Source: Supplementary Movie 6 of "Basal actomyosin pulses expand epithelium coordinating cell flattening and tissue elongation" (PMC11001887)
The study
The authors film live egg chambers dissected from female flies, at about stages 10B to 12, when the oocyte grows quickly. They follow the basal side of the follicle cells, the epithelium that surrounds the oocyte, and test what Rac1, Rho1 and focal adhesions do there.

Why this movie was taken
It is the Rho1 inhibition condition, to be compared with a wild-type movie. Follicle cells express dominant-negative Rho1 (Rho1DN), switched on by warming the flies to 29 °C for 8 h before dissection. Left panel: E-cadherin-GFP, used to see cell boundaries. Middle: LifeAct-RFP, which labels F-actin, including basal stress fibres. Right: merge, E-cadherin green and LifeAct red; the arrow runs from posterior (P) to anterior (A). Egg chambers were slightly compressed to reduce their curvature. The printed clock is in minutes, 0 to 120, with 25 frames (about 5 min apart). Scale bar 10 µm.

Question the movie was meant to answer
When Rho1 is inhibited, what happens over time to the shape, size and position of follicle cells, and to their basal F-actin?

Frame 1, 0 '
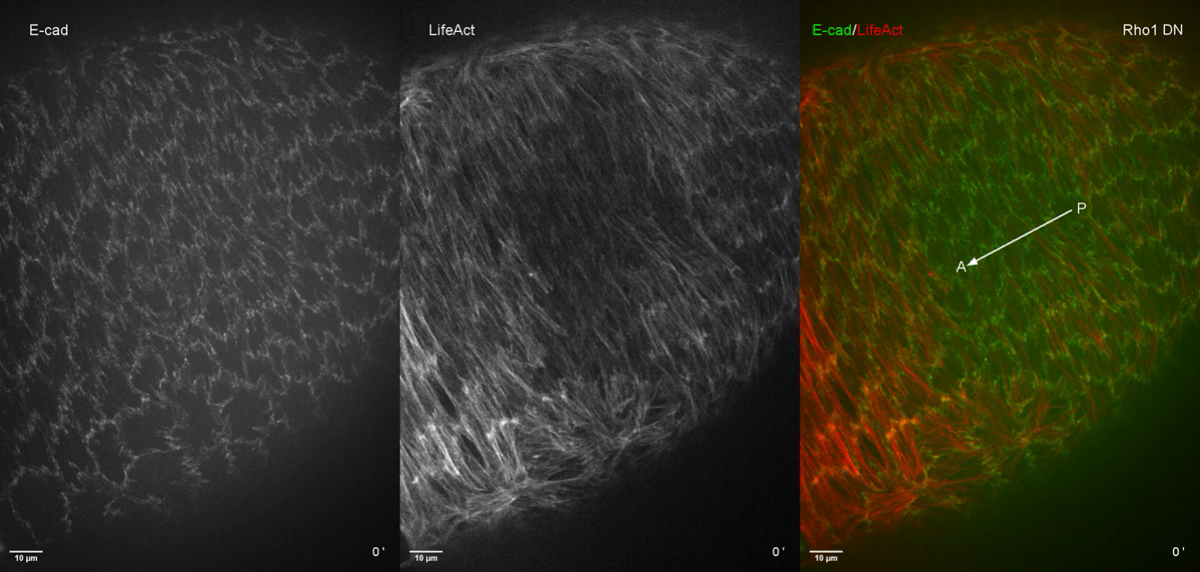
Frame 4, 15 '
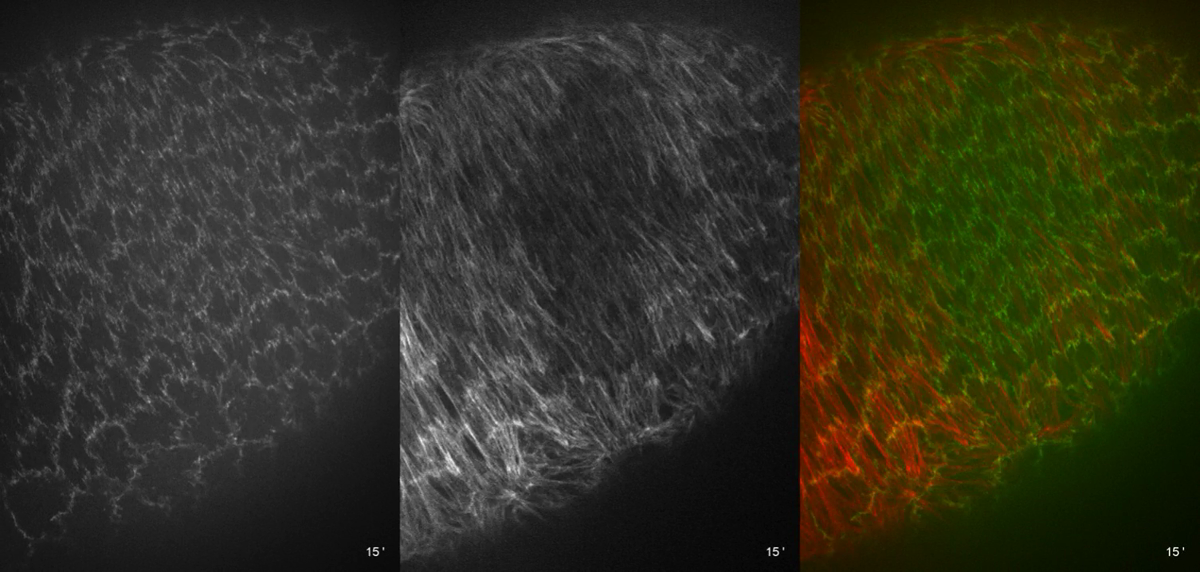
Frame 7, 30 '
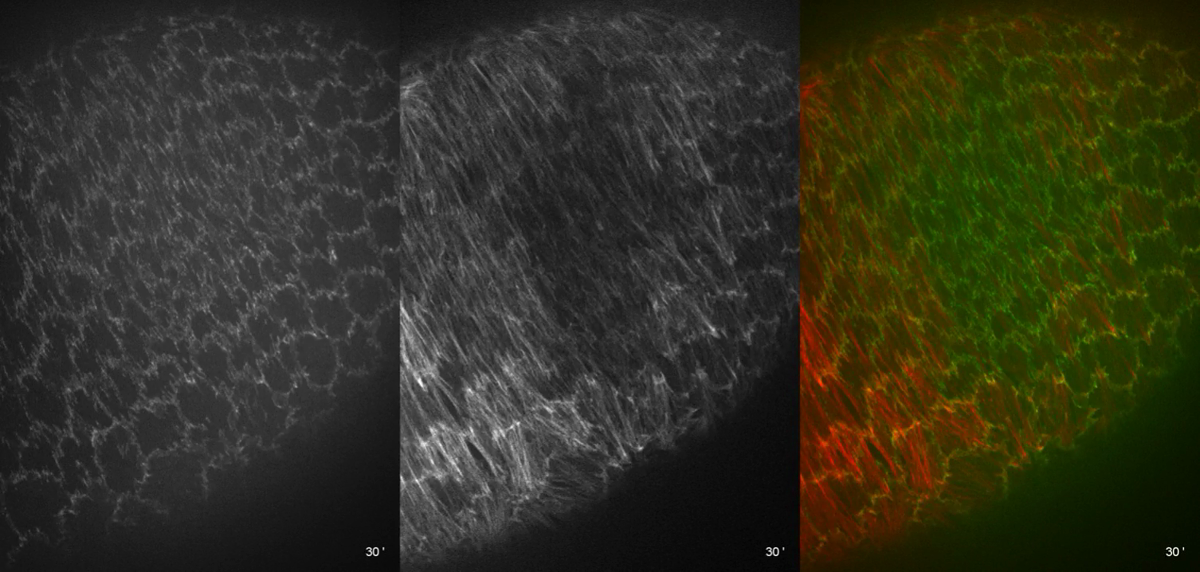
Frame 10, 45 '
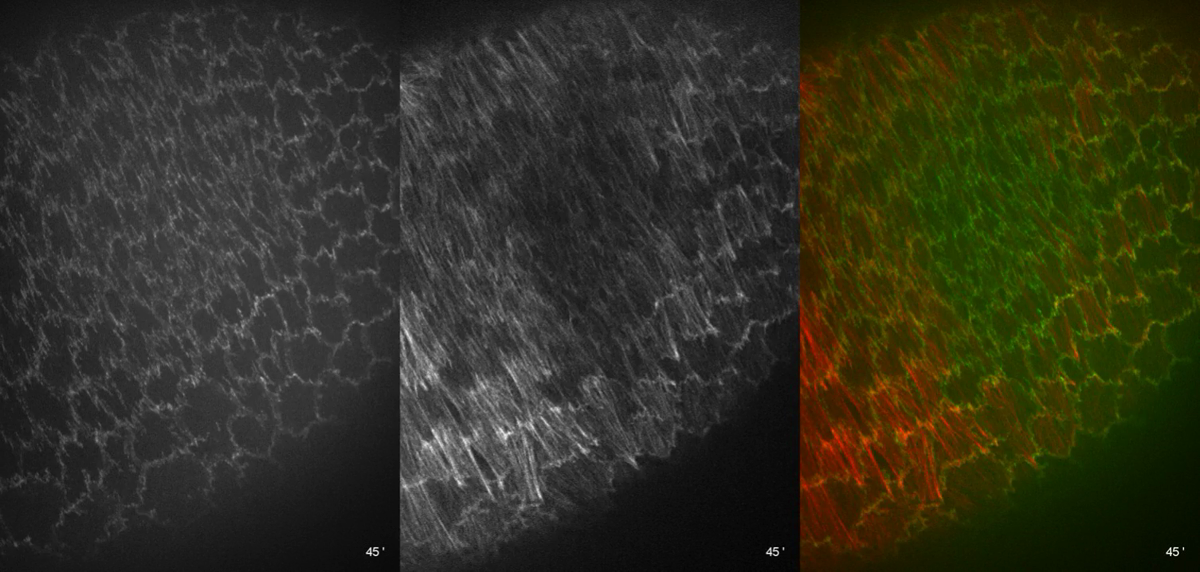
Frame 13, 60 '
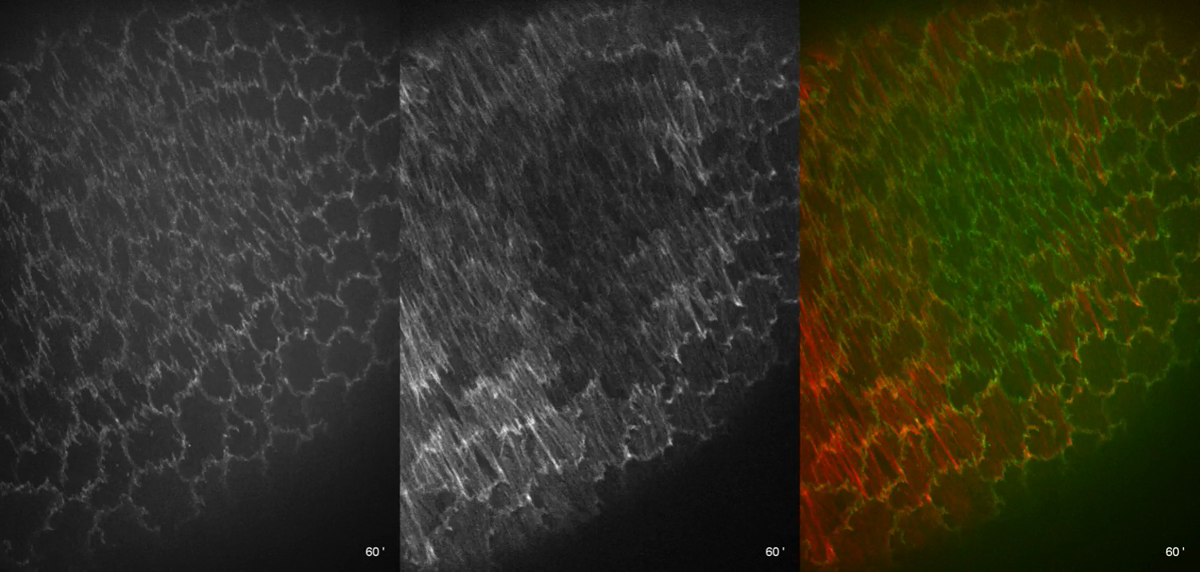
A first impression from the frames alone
A front of cell rounding closes in on the centre. Seen: smooth, fibre-poor polygons start at the posterior and lower edge and occupy successive cells inward, while central borders stay combed to 120'. Cells near the front often change in row order, though posterior islands break it. Known: wild-type cells also round from the posterior and flanks. Inference: a mechanical or maturation signal may pass from cell to cell, a relaxed neighbour making the next cell yield. Strong rival: a focal plane sinking through a dome would also show rounder, deeper outlines from the edge inward. The dark area beyond the tissue edge shrinks late, which fits either deeper focus or real expansion.

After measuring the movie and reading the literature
Known posterior-first expansion wave, with Rho1 blocked
In one fly egg chamber with Rho1 blocked, the cells covering the oocyte lose their parallel actin fibres and comb-like borders from the posterior and lower flank inward, which is the expansion wave that the source paper already reports as normal in this condition.

What could not be tested comes first. This chamber has no z-stack, so the basal plane cannot be checked, and no neighbour was perturbed, so a cell-to-cell relay cannot be tested. Everything below concerns one Rho1DN chamber.

The follicle cells start with parallel basal actin fibres and comb-like borders. These disappear first at the posterior and lower flank, then farther in. I followed points with the tissue and recorded when fibre alignment was lost. By 90 min it was lost in 23 of 24 points near the rim, 9 of 22 in the next band and 4 of 33 farther in. E-cadherin gives the same order to 90 min: 11/11, 9/21, 1/32. The tissue shifted little, so this is not smooth cells drifting inward.

Some results weaken the first reader's wording. By 120 min, 19 of 33 inner points have lost fibre alignment too, and the E-cadherin ordering becomes weak (rho 0.36-0.61). Video texture falls after about 95 min, so the late centre cannot be judged well. Persistent posterior fibre islands break the row order.

A sinking focal plane is a poor but living rival. On a dome it should smooth the deeper-cut centre first (inference). However, the outer edge creeps outward by about 5 um by 75 min and more later, which fits a small focus change as well as growth.

Among five other movies, four show a posterior start: wild-type Movie 4, wild-type Movie 1 (by eye only), Talin knockdown, and weakly Paxillin overexpression. Rac1DN does not. Each is one chamber.

The source paper reports this wave. It says ruffling and spreading extend from the posterior, and that dorsal-central cells do not spread. Fig. 3c shows the ruffling zone advancing in Rho1DN, and Fig. 7e labels Rho1 inhibition as normal wave with inhibited spreading. Supp. Fig. 7 shows the weak actin that does not recover. Whether the centre of Movie 6 is the spared dorsal region is my inference; its view is not stated.

As to cause, nearby points lose fibres at similar times even after distance is removed, to about 70 px. A relay would do this, but so would a curved front, patchy expression or smoothing. Chambers without dumping ruffle everywhere at once, so sequential passage is not required. The nearest other paper opened, PMC6852995, describes basal actin change moving the other way. What is left as new is only a timing map of a known wave in one chamber.

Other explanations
1) Sinking focal plane, about 8% as main cause. It cannot be excluded directly: no z-stack or basement-membrane marker in this movie. Against: a single plane cutting a dome grazes the basal surface at the rim and is deepest in the centre, so sinking should smooth the centre first (geometric inference; weaker if the panel is a projection or the top is flattened). For: the outer edge does creep outward from early on: the LifeAct contour at level 18 moves 544 to 552 px by 45', 560 by 75' and reaches the 596 measuring limit by 120'; E-cadherin contour 34 moves 556 to 560 by 75' and 568 by 120'. Creep of about 16 px (5 um) by 75' fits a small focus change or real growth. Sub-basal outlines are rounder (Supp. Fig. 2c-d).
2) Neighbour relay, about 7%: after removing distance, residual loss times are similar in points 30-50 px apart (Moran 0.28, permutation p<0.001) and 50-70 px (0.14, p 0.03), not 70-100 px (0.00). This fits relay but equally a non-straight front, patchy expression or smoothing, so it is not a test of relay. Against necessity: singed chambers ruffle in all regions at once (Fig. 5g-j).
3) Bleaching or compression: not the main cause before 90' (texture and intensity steady); may contribute later.
4) Tissue drift: rejected by tracking.

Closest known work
PMC11001887 (source, opened): same wave, same genotype, stated as normal under Rho1 inhibition; what is left is only a position-by-position timing of fibre loss in one chamber. PMC6852995 (opened): basal microfilaments condense and disintegrate from dorsal centripetal cells in S10b, spreading to posterior cells in S11; a regional progression too, but opposite direction and without Rho1 inhibition. PMC7703951 (not opened; abstract): anterior-first flattening wave over nurse cells, different cells and stage. PMC5399299 (not opened; abstract): Rho1-ROCK in basal myosin and elongation, no wave in the abstract.

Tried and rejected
Fixed-strip front and edge: the edge readout was capped by the strip; replaced by tracked points and wider edge contours, which showed early slow edge creep and corrected my earlier statement that the edge stayed still to 65'. E-cadherin alignment in WT Movie 1 missed a front visible by eye. E-cadherin to 120' gave weak order. Moran test on residuals: positive to 70 px but confounded. Not run because the data lack it: z-stack or basement-membrane check, per-cell segmentation, perturbation of a neighbour. Five searches found no other report of this wave.

